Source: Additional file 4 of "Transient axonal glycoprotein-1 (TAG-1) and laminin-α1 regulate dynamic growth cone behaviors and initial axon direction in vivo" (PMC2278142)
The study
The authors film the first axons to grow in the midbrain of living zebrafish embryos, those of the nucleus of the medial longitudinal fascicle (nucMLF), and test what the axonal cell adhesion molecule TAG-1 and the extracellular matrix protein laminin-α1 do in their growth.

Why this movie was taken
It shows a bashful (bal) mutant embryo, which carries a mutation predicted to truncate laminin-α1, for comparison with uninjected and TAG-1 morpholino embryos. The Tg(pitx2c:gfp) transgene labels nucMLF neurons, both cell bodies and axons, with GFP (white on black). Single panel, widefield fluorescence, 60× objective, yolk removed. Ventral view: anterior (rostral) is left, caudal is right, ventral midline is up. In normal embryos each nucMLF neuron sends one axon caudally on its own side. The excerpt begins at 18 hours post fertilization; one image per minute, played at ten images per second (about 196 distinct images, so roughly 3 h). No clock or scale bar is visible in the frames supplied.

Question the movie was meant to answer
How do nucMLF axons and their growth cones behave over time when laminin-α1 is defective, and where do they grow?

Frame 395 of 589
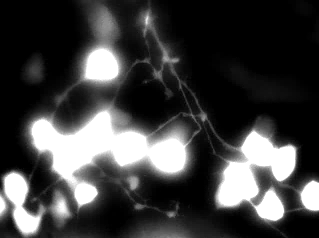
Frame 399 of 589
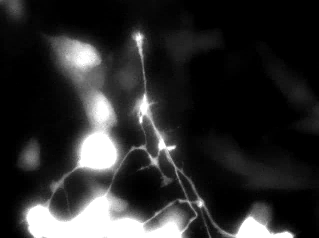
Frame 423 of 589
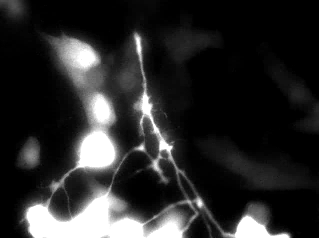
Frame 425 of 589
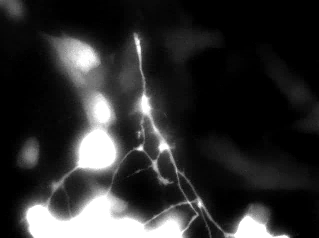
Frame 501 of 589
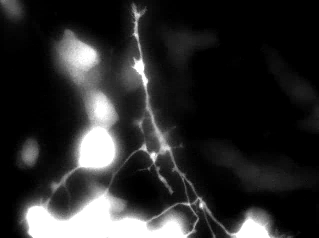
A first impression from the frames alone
The follower growth cone gains on the leader, and both leave their pause at about the same time. Frames: both endings hold position from about 399 to 436. Both have moved toward the midline by 453, while the rostral soma barely moves. The follower then covers roughly twice the leader's distance, so the gap shrinks from about two soma diameters to about one by 520. Known: in other systems later axons often grow faster on an existing axon than pioneers do on matrix. Inference: the axon surface is the better substrate where laminin-α1 is defective. The shared restart suggests a common permissive change in the tissue or mechanical coupling along the shaft. The notes record following, but not the closing gap or joint onset.

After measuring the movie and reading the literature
A trailing growth cone closes on the leader
In one pair of growth cones in one laminin-mutant zebrafish embryo, the trailing one came closer to the leader, mostly while the leader was shrinking back and during one late leap, rather than by steadily outrunning it; the cause was not tested.

First, what is missing: this is one pair of endings in one embryo. Nothing here shows by labelling that they are two axons, no force was measured, and no other pair was tracked. Five other movies, judged by eye, gave no clear repeat (0 of 5; two not testable).

In normal embryos the first midbrain axons run caudally. In this bashful mutant, some grow toward the ventral midline, and two endings sit one behind the other on a common thread. The first reader saw the rear one gain on the front one after both restarted together, and suggested the leader's surface is a better road than the defective matrix.

The shrinking gap is real: 67 px at frame 399, 27-29 px at 519-522, with drift of about 1.5 px and no stage jump in between. Counted from 441 to 519, the follower did cover about twice the leader's distance.

The timing tells a different story from steady gaining. Until 441 the leader was slipping back about 7 px, its shaft kinked. Both then turned within minutes (hinge fits: leader 438, follower centre 439.5, follower front about 433). Over the next 22 min they covered 30 and 33 px, and the gap went from 57 to 54 px, ranging 49-59. It collapsed only at 507-519, as the follower stretched forward and the leader pulled back.

Measurements that cut against this reading: the follower's fitted speed to frame 480 is 15-22% higher; its centroid closes more gradually than its front; and the near-joint turn is left unexplained. A better axonal substrate is therefore not excluded, only unsupported, the more so as the follower had stood for about an hour beside the leader's existing shaft.

A pull along the shaft could explain the joint turn, since the kink straightens as the leader re-spreads. But speeds are uncorrelated at zero lag (r = 0.12), and the stronger, untested correlations have the follower leading. A change across the tissue is equally possible; the paper notes that some bal axons accelerate near the midline.

The follower looks and probes like a growth cone, and the paper arrows both endings. Still, the shaft behind it does not clearly double in brightness, so a branch or travelling wave remains possible. In a TAG-1 knockdown movie a similar swelling stayed behind.

Figure 4b already pictures the endings far apart at 2:24 and close at 3:16. Figure 5, with another bal sequence, was not viewed. What remains new is the timing of one event: a minor detail.

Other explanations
1. Leader's axon is a better substrate than defective matrix (first reader), about 15%. For: source text says contacts appeared to expedite growth, in uninjected embryos; fitted follower slope slightly steeper. Against: near-equal distance in the shared advance; the hour-long stall beside an existing shaft. Not excluded, because no control pair was measured.
2. Mechanical coupling as cause of the joint restart, about 12%. For: shaft deviation 2.7 px at 432-435, 0.7 at 447 and 0.2 at 453 as the leader re-spreads. Against: the same measure reaches 2-3.4 px later; zero-lag r = 0.12; the follower front may start first, and the higher correlations have the follower leading, opposite to a leader that pulls.
3. Common permissive change near the midline, about 15% for the joint restart. For: near-joint onset; the source says some bal axons accelerate near the midline. Against: no independent marker; endings about 57 px apart.
4. Follower is a branch, varicosity or travelling wave of the leader's own axon, about 30% as to identity (compatible with the above). For: shaft behind it only modestly brighter after passage (rows 75-96, raw about 1.2-2 times by frame, reference axon itself up about 1.2 times); 54% of bal axons branch. Against: broad growth cone where several axons meet, large side lobe with filopodia at 489-504, the paper's arrows.
5. Drift, stretch or splice: rejected inside 399-536.

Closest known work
Nearest opened: PMC2278142 (opened, most of the text). Same movie; pictures the two endings nearing and says axon contact expedites growth in uninjected embryos. Left as new here: only the minute-scale timing of one pair (retraction, near-joint turn, level gap, late leap).
PMC5478281 (opened, selected passages): tension and adhesion govern zippering of axon shafts in mouse olfactory cultures. Bears on rival 2; differs in being ex vivo and about shafts, with no joint growth-cone restart in the passages read.
Not opened, abstract openings only: PMC5741660 and PMC4805541 (growth-cone-like actin waves along neurites; the first reports transient growth cone retraction), relevant to rival 4; PMC3087191 (laminin orients retinal axon emergence in vivo), not about followers.
Six searches on pioneer/follower growth, axon tension, shaft waves and laminin mutants gave no report of this exact event in titles and openings. Faster growth of followers in other systems is recalled only, not checked.

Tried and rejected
First ridge tracker locked onto a neighbouring soma and was discarded. The 90-grey threshold lost the leader before frame 417, so 50 was used. Shaft brightness as a test for a second axon was inconclusive. Shaft deviation as a slack measure was not specific. Scale was not calibrated, so distances are in pixels. Final check requested: no call remained to open Figure 5, track S3/S6 or test the lagged correlations; these gaps are stated and probabilities were lowered.

